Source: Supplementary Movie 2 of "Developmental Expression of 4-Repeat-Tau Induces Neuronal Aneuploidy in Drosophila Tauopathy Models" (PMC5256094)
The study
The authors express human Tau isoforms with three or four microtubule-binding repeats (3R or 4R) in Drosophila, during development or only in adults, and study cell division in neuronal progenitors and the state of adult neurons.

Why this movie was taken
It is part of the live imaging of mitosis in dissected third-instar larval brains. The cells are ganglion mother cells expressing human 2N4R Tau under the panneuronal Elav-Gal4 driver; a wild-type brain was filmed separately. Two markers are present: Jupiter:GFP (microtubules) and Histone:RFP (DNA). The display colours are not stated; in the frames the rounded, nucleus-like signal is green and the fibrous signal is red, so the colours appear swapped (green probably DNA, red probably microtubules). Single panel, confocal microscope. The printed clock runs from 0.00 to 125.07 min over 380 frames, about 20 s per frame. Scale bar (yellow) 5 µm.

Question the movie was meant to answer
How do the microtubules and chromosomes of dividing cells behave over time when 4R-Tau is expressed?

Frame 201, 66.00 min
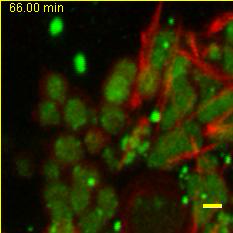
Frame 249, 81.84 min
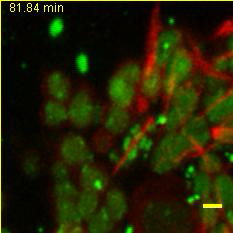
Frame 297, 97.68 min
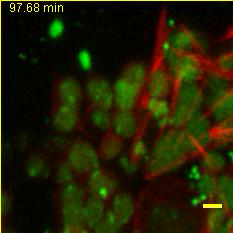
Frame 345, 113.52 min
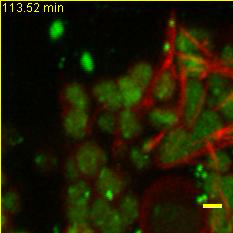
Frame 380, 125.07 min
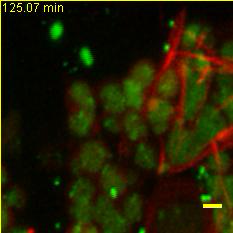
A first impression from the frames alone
Chromatin returns along the midzone bundle to the larger daughter after segregation. Seen: the smaller Histone group stretches along the Jupiter bundle and splits. One piece then moves back and reaches the larger mass over about five minutes, while a spot of about 2 µm stays behind. The background describes unequal, asynchronous segregation but not a reversal after it. Inference: recoil of a chromatin bridge, minus-end transport along a bundle still anchored at the larger side, or recapture of a lagging chromatid. The larger nucleus would then hold nearly all the replicated genome, so this may be close to a failed division and not only the gain or loss of one chromosome. A focus shift could mimic part of it.

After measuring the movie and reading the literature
Late chromosome piece rejoins the larger daughter side
In one fly brain cell making too much human Tau, the small chromosome group split in two after separation; one half crept back over about six minutes to touch the larger group, which was itself moving towards it, leaving the other half behind.

First the limits: this is one division (1 of 1 in this movie), in one optical view, without membrane or centromere markers. Incorporation into the large nucleus was tested by in-plane histone sums and not supported; the force was not testable.

The cell is a ganglion mother cell with excess human 4R-Tau that leaves a near two-hour arrest late in the movie. It segregates unequally: a large mass at the top and a small group near the neuroblast, joined by a bright microtubule bundle. The first reader saw part of the small group return. I find this in the image, but much of the 'return' is the large nucleus coming to meet it.

Around frames 308-314 the small group lengthens along the bundle and splits. One piece moves off from the other at about 0.7 µm/min, from 2.5 to 6.6 µm between frames 312 and 330, a continuous track. Normalised histone signal is about 150 before the split and 130-153 for the pieces together, with roughly half in the piece that stays. Neighbouring nuclei keep their sharpness; drift is small apart from one 1.6 px jump at 312-313. A piece drifting in from another plane is unlikely.

Meanwhile the large mass moves about 4.4 µm towards the piece, against about 2.6 µm by the piece (computed). The bundle loses its half near the large mass; a stub remains, with the residual piece at its far end until the movie stops. Both wild-type divisions measured (2 of 2) also re-approach, from 8.5 to 4.9 and 7.8 to 4.9 µm; the one Tau division measured in Movie S3 did not within 4 minutes. So the re-approach alone does not signal a failed division. The split and change of side by one piece were absent in 2 wild-type and 4 S3 Tau divisions and not seen in S6, which is too noisy. None of those had the long arrest.

The piece touches the mass at 324-328, is a dim lobe at 330-337, then cannot be told apart; the mass's signal falls back by 342-346. 'Nearly all the genome' is not supported.

Candidate forces are an unseen tether or residual catenation, microtubule capture or transport, or passive recoil. No thread is visible, and the residual piece does not follow, which argues against pure recoil.

The paper reports unequal, asynchronous segregation and, as far as I read, no return. The nearest opened paper has late fragments joining one fly neuroblast daughter. I rate this a real, single-cell new case of a known kind.

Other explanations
(a) Focus shift, or U entering from another plane: about 0.1. Against: U+L matches the earlier group within about 12%, neighbours keep their sharpness, the track is continuous. For: a 1.6 px jump at 312-313; sum dips at 318-320; M's in-plane shape and total change a lot after 338.
(b) U only touches or overlaps M and later leaves the plane or forms a micronucleus: about 0.35. For: M's sum falls back to about 400 by 342-346. Against: one oval, then a round nucleus from about 355.
(c) Cytokinesis fails and all masses stay in one cell: about 0.2. For: masses return towards each other; the S3 Tau cell measured did not. Against: the stub persists with L at its far end, and wild-type daughters re-approach as much. No membrane marker.
(d) Passive carriage of U by cell-shape recoil: about 0.25. For: M moves more than U. Against: L, on the same stub, does not move with U (U-L grows by 4 µm).
(e) Large nucleus gets nearly all the genome: not established. In plane the small group is about 28% of histone signal before and L about 15% after (estimated from a check, removing the neighbour nucleus from M); one optical view cannot give genome shares.

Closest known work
Nearest opened: PMC7886193 (passages): fly neuroblasts with acentric fragments. Sisters lag, sometimes fail to separate (17% in control, 54% with Topo II knockdown), go together to one pole and join that daughter nucleus. Same: fly larval brain, late pieces joining one daughter unequally. Differs: induced breaks, pieces start at the equator, no Tau. Left as new: a piece leaving a group already near one pole and reaching the other side, in 1 cell.
PMC8629432 (opened by keyword): human lagging kinetochores, mostly corrected in anaphase; these join their own mass.
PMC4833329 (opened by keyword; no match returned; abstract): excess Tau impairs mitosis and kinesin-5 and causes aneuploidy; not checked for chromatin return.
PMC8218814 (abstract only): crane-fly spermatocytes; tethers carry cut arm fragments across the equator to the opposite chromosome, and with Calyculin A chromosomes move backward at the end of anaphase. Same: backward motion after anaphase. Differs: meiosis, cutting or drug.
PMC6598993 (abstract only): yeast telophase DNA breaks partly reverse segregation; other organism and cause.

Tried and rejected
Disc sums around M to look for a gain: fell from about 32,000 to 25,000, against a gain, but confounded by M's changing shape, dimming and a neighbour nucleus. Thresholded M sums include that neighbour until frame 320 and U after 324, and fall back to about 400 by 342, so they do not prove incorporation. Automatic tracking of one S3 cell jumped to other nuclei (10.6 to 18.9 µm) and was discarded; the other S3 cell showed no decline in 4 min (9.0 to 10.9 µm), which is kept as evidence against general re-approach. The scale-bar test in a check failed and was redone in a check. The Jupiter kymograph is blurred because the bundle bends off the sampled line; bundle loss was read by eye from frames.

